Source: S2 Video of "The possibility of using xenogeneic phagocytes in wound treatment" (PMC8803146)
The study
The authors collect hemocytes from the hemolymph of C. vicina larvae and prepupae, characterise them by staining, electron microscopy and cytometry, and test their behaviour in vitro in simple models of a wound containing vertebrate tissue debris.

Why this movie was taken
It is part of the in vitro wound model. Live hemocytes in a culture dish are combined with a suspension of separate myofibrils, made by grinding fresh chicken or pig muscle and breaking it up by pipetting; the caption does not say which animal. The medium is phosphate-buffered saline with 20% heat-inactivated larval plasma and antibiotics. Single-panel, phase-contrast time-lapse on an inverted microscope; no fluorescent marker, and nothing in the field is labelled except the scale bar. Scale bar 10 µm. Playback is 90 times real speed; no clock is printed and the frame interval and total real duration are not stated.

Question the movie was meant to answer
How do the insect hemocytes behave in the presence of separate vertebrate myofibrils, and does either the cells or the myofibrils change over time?

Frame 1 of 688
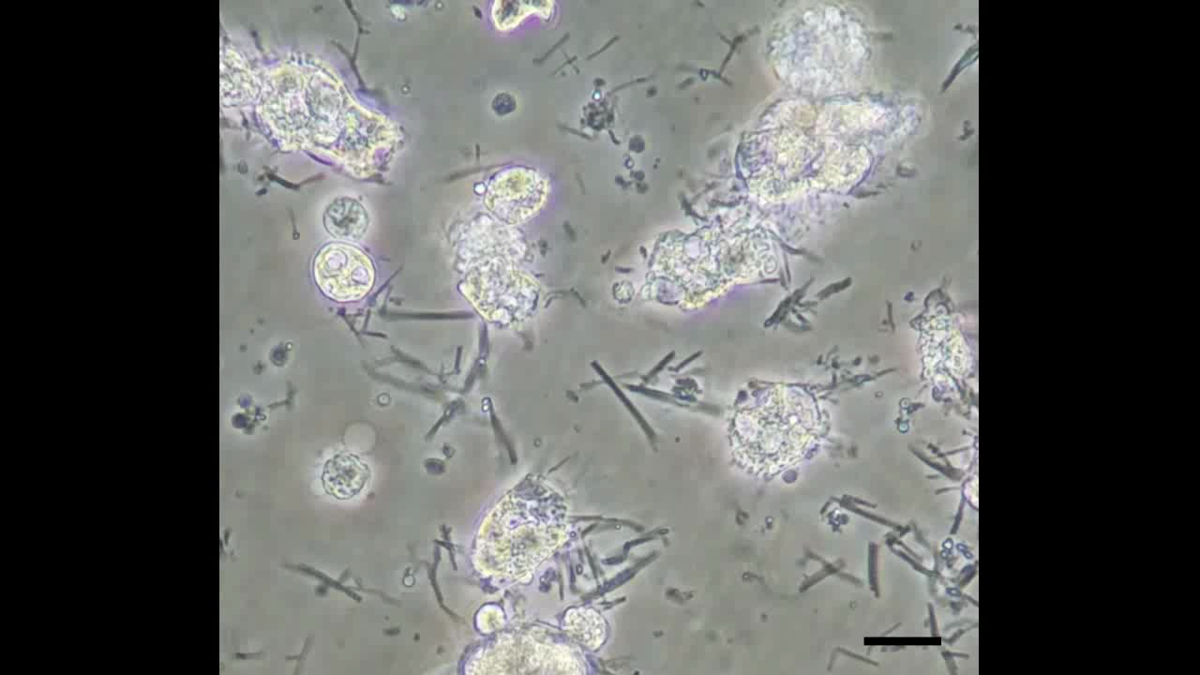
Larval blowfly hemocytes, the insect's circulating immune cells, share a dish with myofibrils, the actin-myosin contractile rods of vertebrate muscle, here stripped of their fibre. In the larva, hemocytes engulf small particles, wall off or clot around larger ones, and clear dying tissue at metamorphosis. Fly plasmatocytes recognise a target by surface receptors, then push actin-driven membrane around it. The myofibrils test this machinery with foreign debris that is stiff and often about as long as a cell: the cells could ignore it, gather it, swallow it or digest it outside. Without added ATP the myofibrils should be inert, so lasting movement or loss would point to the cells, unless they simply drift or dissolve.

At the start, most myofibrils lie free as straight, sharp-edged rods, roughly 1 µm thick and up to about 14 µm long. The hemocytes range from smooth, round cells of 6–8 µm to granular, vacuolated ones above 12 µm, several of them clumped. This probably reflects a mix of types or activation states, which phase contrast cannot assign. Some large cells have irregular, fringed margins with rods and fragments against them, so contact already exists; one still frame cannot tell active attachment from chance settling. The vacuoles might hold earlier meals, but nothing identifies their contents.

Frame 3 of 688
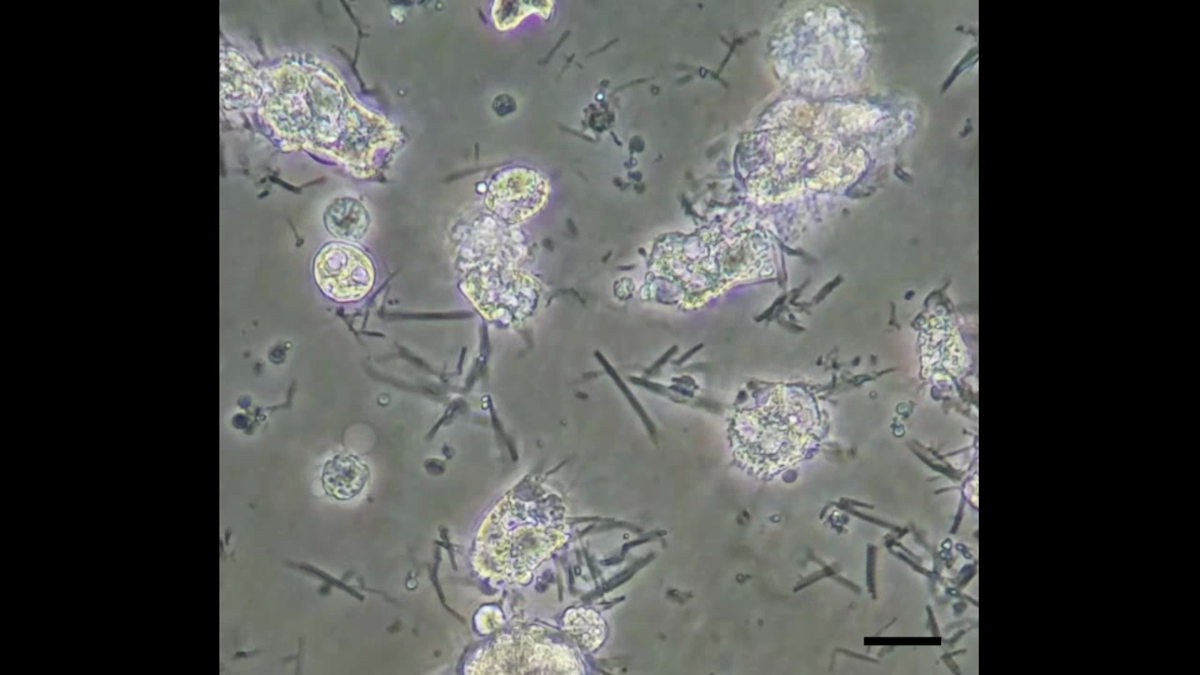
The hemocytes have not yet done anything to the myofibrils that can be seen. Their outlines, fringed margins and clumps are the same, and the smooth round cell keeps its two large vacuoles in place. Only seconds have probably passed, too little for most actin-driven spreading or engulfment to show.

The small changes are in the debris. A loose bundle of myofibrils beside the large granular clump shifts and turns slightly, and a few short rods and granules away from the cells change angle or position. Such small movements in different directions fit Brownian motion or weak currents, and need neither myosin activity nor pulling by cells.

By contrast, the long rod whose end meets a granular hemocyte stays put. It may be held by the cell surface, but it could equally be stuck to the dish, so this is only a hint of attachment. This jitter is the baseline: pulling by hemocytes should appear as sustained movement toward a cell.

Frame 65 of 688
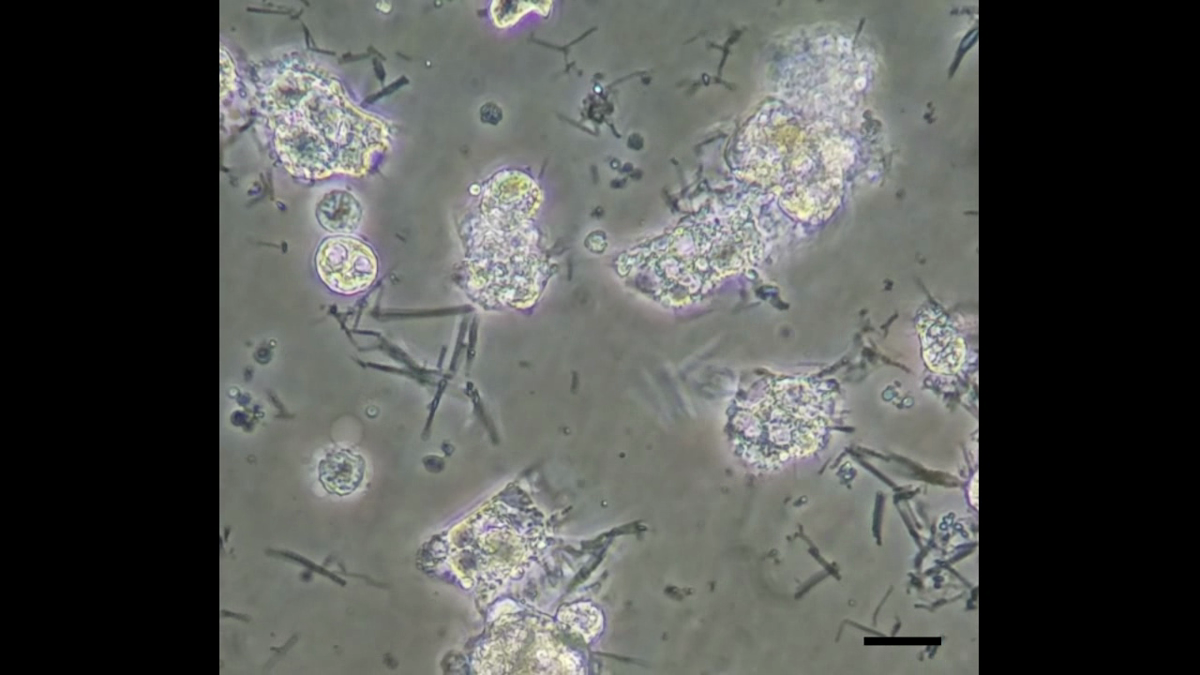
The granular hemocytes are now gathering myofibrils. The loose bundle beside the large clump reaches the nearest cell's edge early, then steadily compacts into a short dark knot against it. This is the sustained approach that jitter would not give, so my earlier reading of that bundle as merely drifting is now doubtful. A second hemocyte, just above the lowest clump, draws the splayed rods at one side into a tighter sheaf. On its other side it brings a jointed chain of rods to its margin and packs the near end into a dark knob, while the cell becomes angular. Many free rods away from cells barely move, arguing against a general current. Probably thin, actin-based extensions, unresolved here, stick to the rods and retract.

The rods near the round fringed cell quickly leave focus and stay blurred beside it, so they were lifted, by the cell or by flow.

The hemocytes also draw together: clumped cells pack more closely and their boundaries blur, suggesting cell–cell adhesion. The smooth vacuolated cell hardly changes, so not all hemocytes respond. Nothing yet shows engulfment or digestion.

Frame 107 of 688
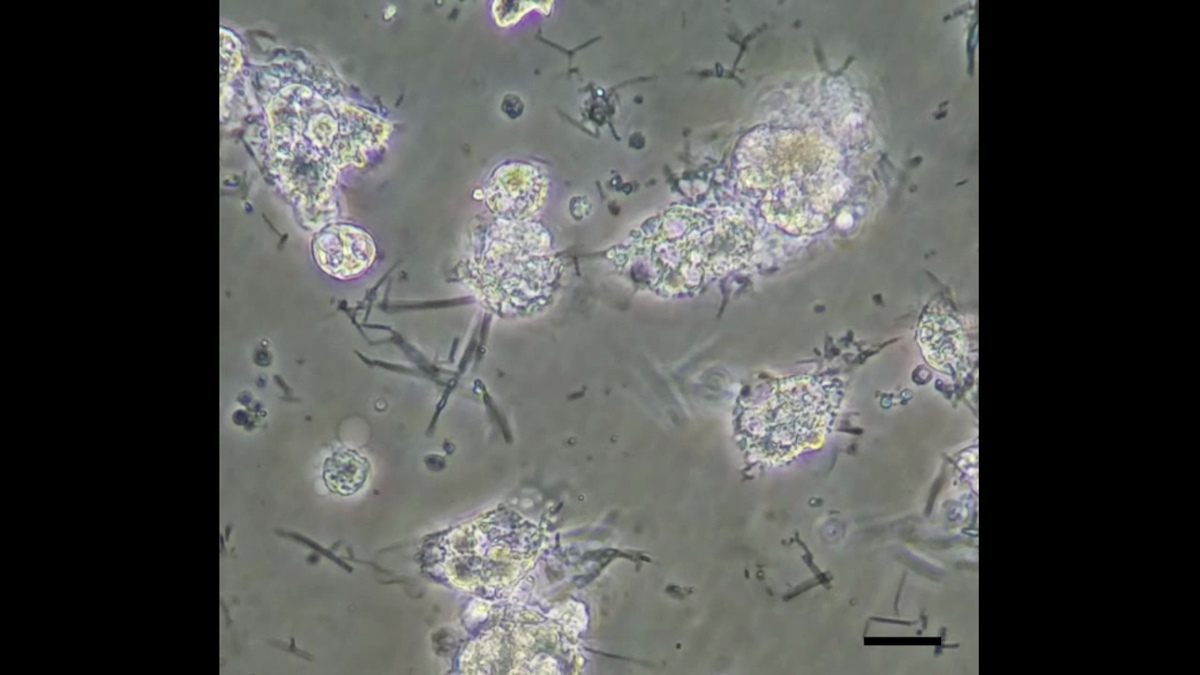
The hemocytes are tightening contacts with both debris and one another, probably through thin adhesive extensions that stick and then shorten under actomyosin tension. The dark bundle below the large clump moves to the tapered cell's edge, while the debris between the fringed hemocyte and its right-hand neighbour condenses into a knot with a strand toward that neighbour. The fringed cell becomes angular, as if under tension. A thin strand also spans the tapered cell and the neighbouring cell pair, though it could be a cell process or a held rod.

At upper left, a granular hemocyte extends a lobe over the small round cell, whose outline fades beneath it; covering, merging and engulfment look alike here. The lobe then reaches the smooth vacuolated cell, which keeps its form.

At the right edge, a granular hemocyte that was only a sliver of margin moves into view. The large rod network beside it swings away mid-interval and tilts out of focus, its main pieces still linked. Nearby rods barely move, favouring pulling by that cell over a broad current, although their contact lies out of focus. The myofibrils are being moved, with no clear digestion.

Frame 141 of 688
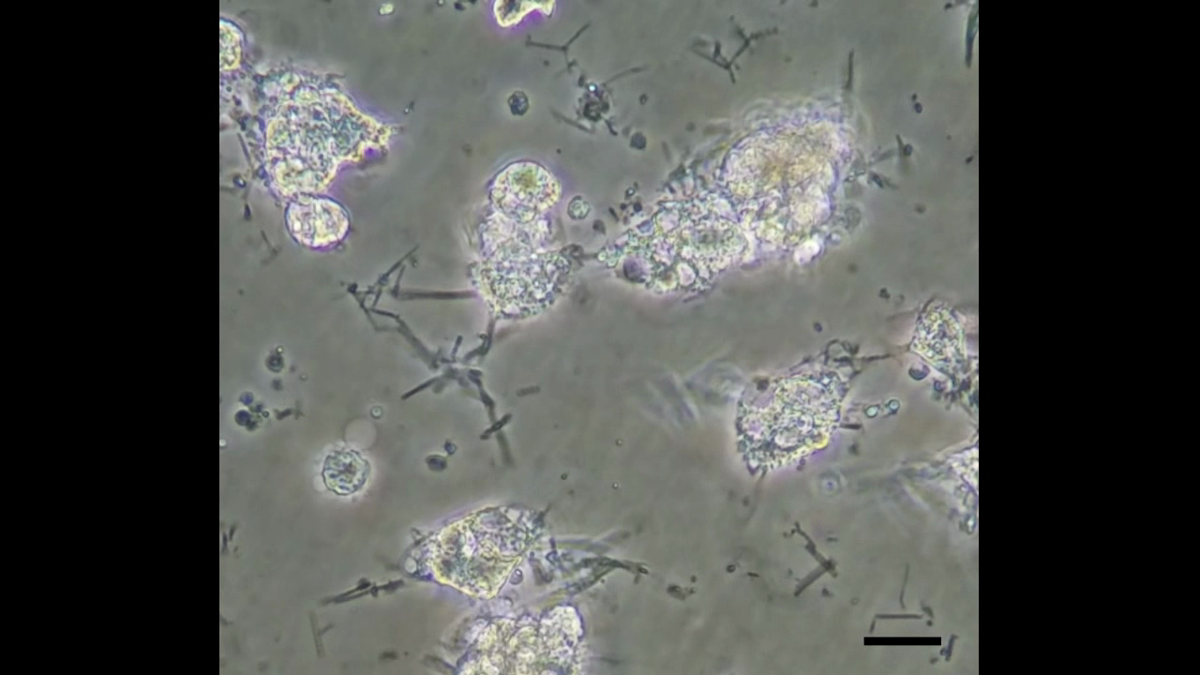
The hemocytes continue to contract and reel in whatever they hold, including each other. The lobe that touched the smooth vacuolated cell shortens steadily, drawing that cell about 4–5 µm to the clump, where its vacuoles become harder to distinguish. It is probably a passive passenger on an adhesive, actomyosin-driven process. The small round cell is now fully covered and its fate is uncertain. A ring-shaped body deeper in the clump also fades, but it was seen while that cell was still outside, so it is something else.

The clearest capture is beside the angular hemocyte just above the lowest clump. A free rod swings early into line with the cell's tapering side, then stays there in a bundle close to that side, as expected for a rod held at one end. The middle pair's rod network folds and moves slightly toward the cells, while a dark knot collects between the pair and the tapered cell as their gap narrows. That favours debris held in the strand, perhaps along with a cell process. The right-edge hemocyte advances with the blurred network beside it.

The large clump's pale margin also draws in. The isolated round cell stays still, arguing against drift. The rods remain distinct, with no clear digestion.

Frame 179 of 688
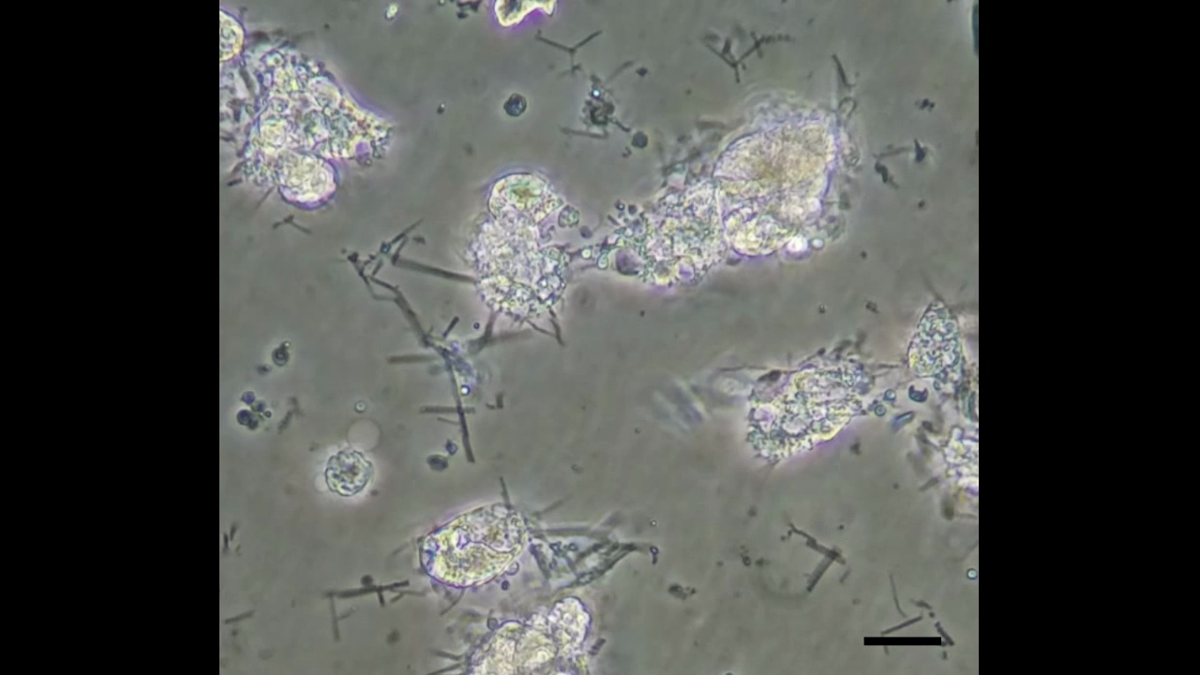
The hemocytes now pull harder on one another than on the free debris, and the clumps are compacting like adhesive, contractile tissue. The upper-left clump steadily draws the smooth vacuolated cell in by about another 5 µm, until the two overlap; it keeps a distinct outline, so this still looks like adhesion or covering rather than uptake. In the middle pair, the round cell flattens into a dome against its granular partner, as spreading adhesion between cells would produce. The fringed hemocyte shifts toward its right-hand neighbour, which tapers as if under tension.

The angular hemocyte rounds to a smooth oval. Its right-hand rod bundle stays attached, but on the other side its margin withdraws, leaving rods behind: not every contact holds.

The middle network's lower arm swings while a long rod stays anchored to the pair, probably pivoting on loose joints between rods. The rods remain distinct; neither engulfment nor digestion is visible.

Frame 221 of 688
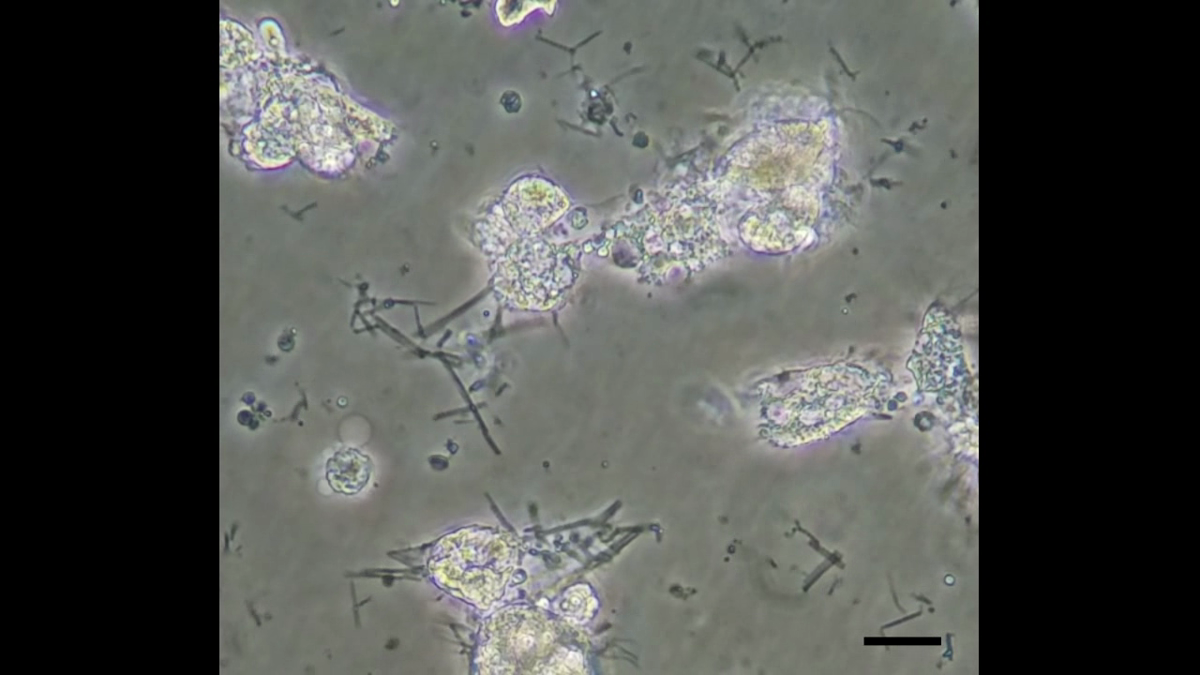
The hemocytes are still shortening their links to debris and to each other, now bringing separate cells together. The oval hemocyte steadily rounds up and moves about 2–3 µm while the lowest clump bulges toward it, until the two meet. The rods on its retreating side follow and converge into a sheaf pointing at it, so I was wrong to call that contact lost: a thin, unresolved tether probably persisted.

The fringed hemocyte elongates and closes at least half the gap to its right-hand neighbour. The blurred rods behind it travel the same way, favouring attachment to the cell over lifting by flow. The middle pair's granular part resolves into two cells, one pale and one lower and rounder, so the group is a trio. It keeps hold of its long rod, which swings smoothly about its cell-held end, as in a jointed scaffold under tension.

In the upper-left clump, the smooth cell sinks further in and its inner border blurs; adhesion, overlap and uptake remain indistinguishable. On the clump's opposite side, a smooth, phase-bright finger pushes out to about 4–5 µm, perhaps a large bleb or an elongate cell emerging. The isolated cell remains still, and the captured rods keep their sharp edges.

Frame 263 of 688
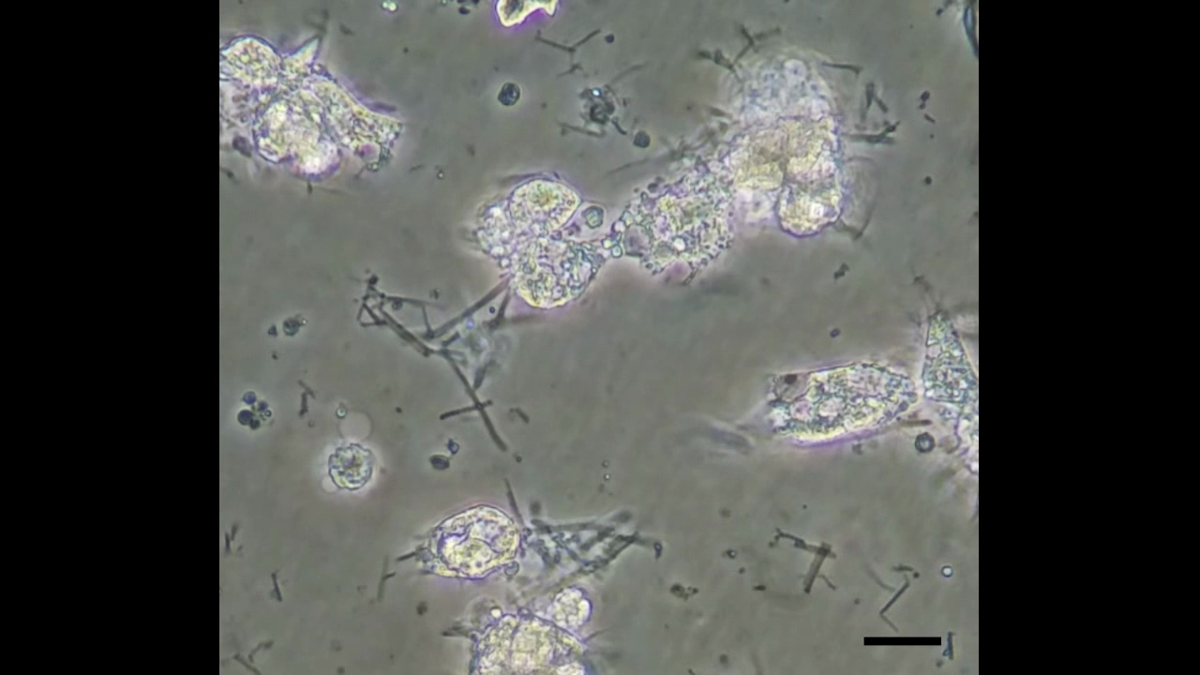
The hemocytes keep contracting, but not every bond between them holds. The oval hemocyte peels away from the lowest clump it had just met, and a gap of about 4 µm opens as it shortens and the clump draws back. Its bundle on the other side stays attached, so that contact seems stronger. Its pointing sheaf shrinks to a short stub, mostly in the middle of the interval. The cell probably reeled the rods over or under itself; uptake is possible, but a rod left nearby suggests some simply slipped free.

The fringed hemocyte glides on until it almost touches its tapering neighbour, its blurred rods following. The middle trio shifts toward the tapered cell, shortening their bridge and towing the rod network about 1 µm.

The upper-left clump's bright finger lengthens to about 7 µm, narrows to a point, then tilts over and shortens, so it was a transient protrusion or an elongate cell settling back. In the large clump, one cell moves sideways while a pale, out-of-focus lobe expands beyond the margin among nearby rods. This could be active spreading or cytoplasm squeezed out by compaction. Rods still in view remain sharp, without clear digestion.

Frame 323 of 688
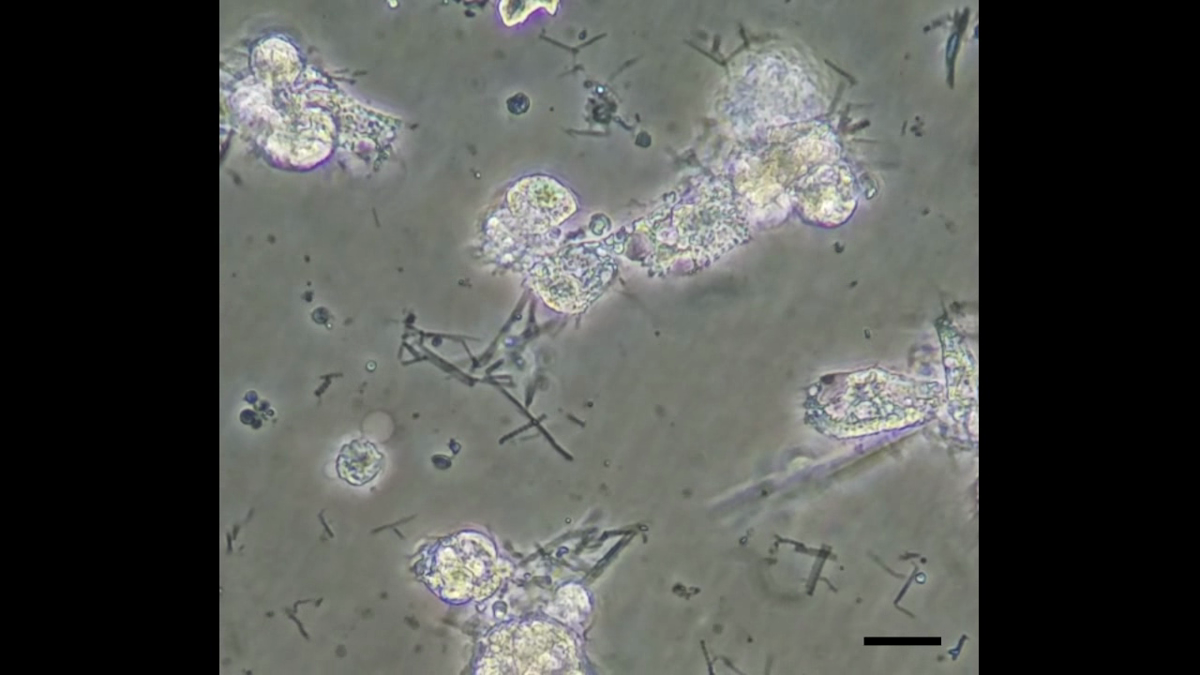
The hemocytes' contractile links now tow debris over larger distances. The middle trio's lower cell slides toward the tapered cell, closing most of their gap and starting to part from its pale partner. Its rod network follows by at least 5 µm while swinging about the cell-held end. Some nearby loose debris also drifts that way and the isolated cell shifts about 1 µm, so weak flow may contribute; other granules stay put, and I can no longer call that isolated cell motionless.

The fringed hemocyte completes its approach and joins its neighbour. Late in the interval, a bundle over 20 µm long appears beside it, out of focus; the blurred rods trailing it were probably one end of this bundle, now tipped flatter.

The oval hemocyte rounds up and comes back to within about 2 µm of the lowest clump, with small beads in the gap. Mid-interval a bent, thin strand wraps around its far side and is soon gone, leaving short stubs at the margin: gathering or loss of focus would look alike. Cells in the upper-left and large clumps bulge into spheres, as rising cortical tension would produce, while the large clump's pale lobe broadens and rods on its right gather at its edge. Rods in focus remain sharp, without visible digestion.

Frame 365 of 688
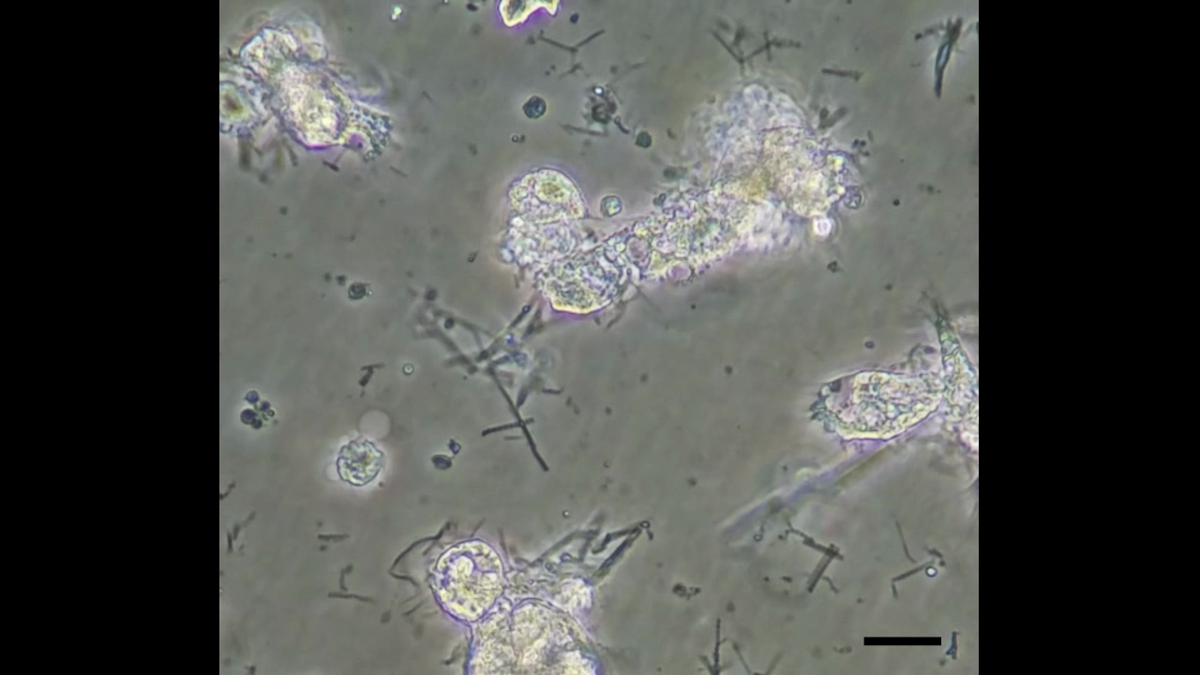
The hemocytes are consolidating into a contractile chain. The trio's lower cell and the tapered cell close their last gap, while the large clump's pale lobe withdraws 4–5 µm toward its core from the other end. These opposing movements fit actomyosin tension better than flow, yet many loose granules and rods now drift steadily by about 5 µm, so slow approach alone no longer proves pulling. The held rod network instead swings against this drift, still anchored to the trio. The oval hemocyte closes its gap and presses against the lowest clump again, so their separation was temporary.

As the lobe withdraws, rods above it stay outside, so its earlier spread did not capture them all. The rounded cell at the clump's edge loses its smooth outline, and a small bright bead appears there, perhaps a bleb; flattening into neighbours or damage could explain this. At upper left, another granular cell with debris enters from beyond the field beside the clump, whose spheres flatten.

Late on, a curved strand again lies beside the oval hemocyte: rods released, drifting in, or coming into focus. Rods in focus remain distinct, without clear digestion.

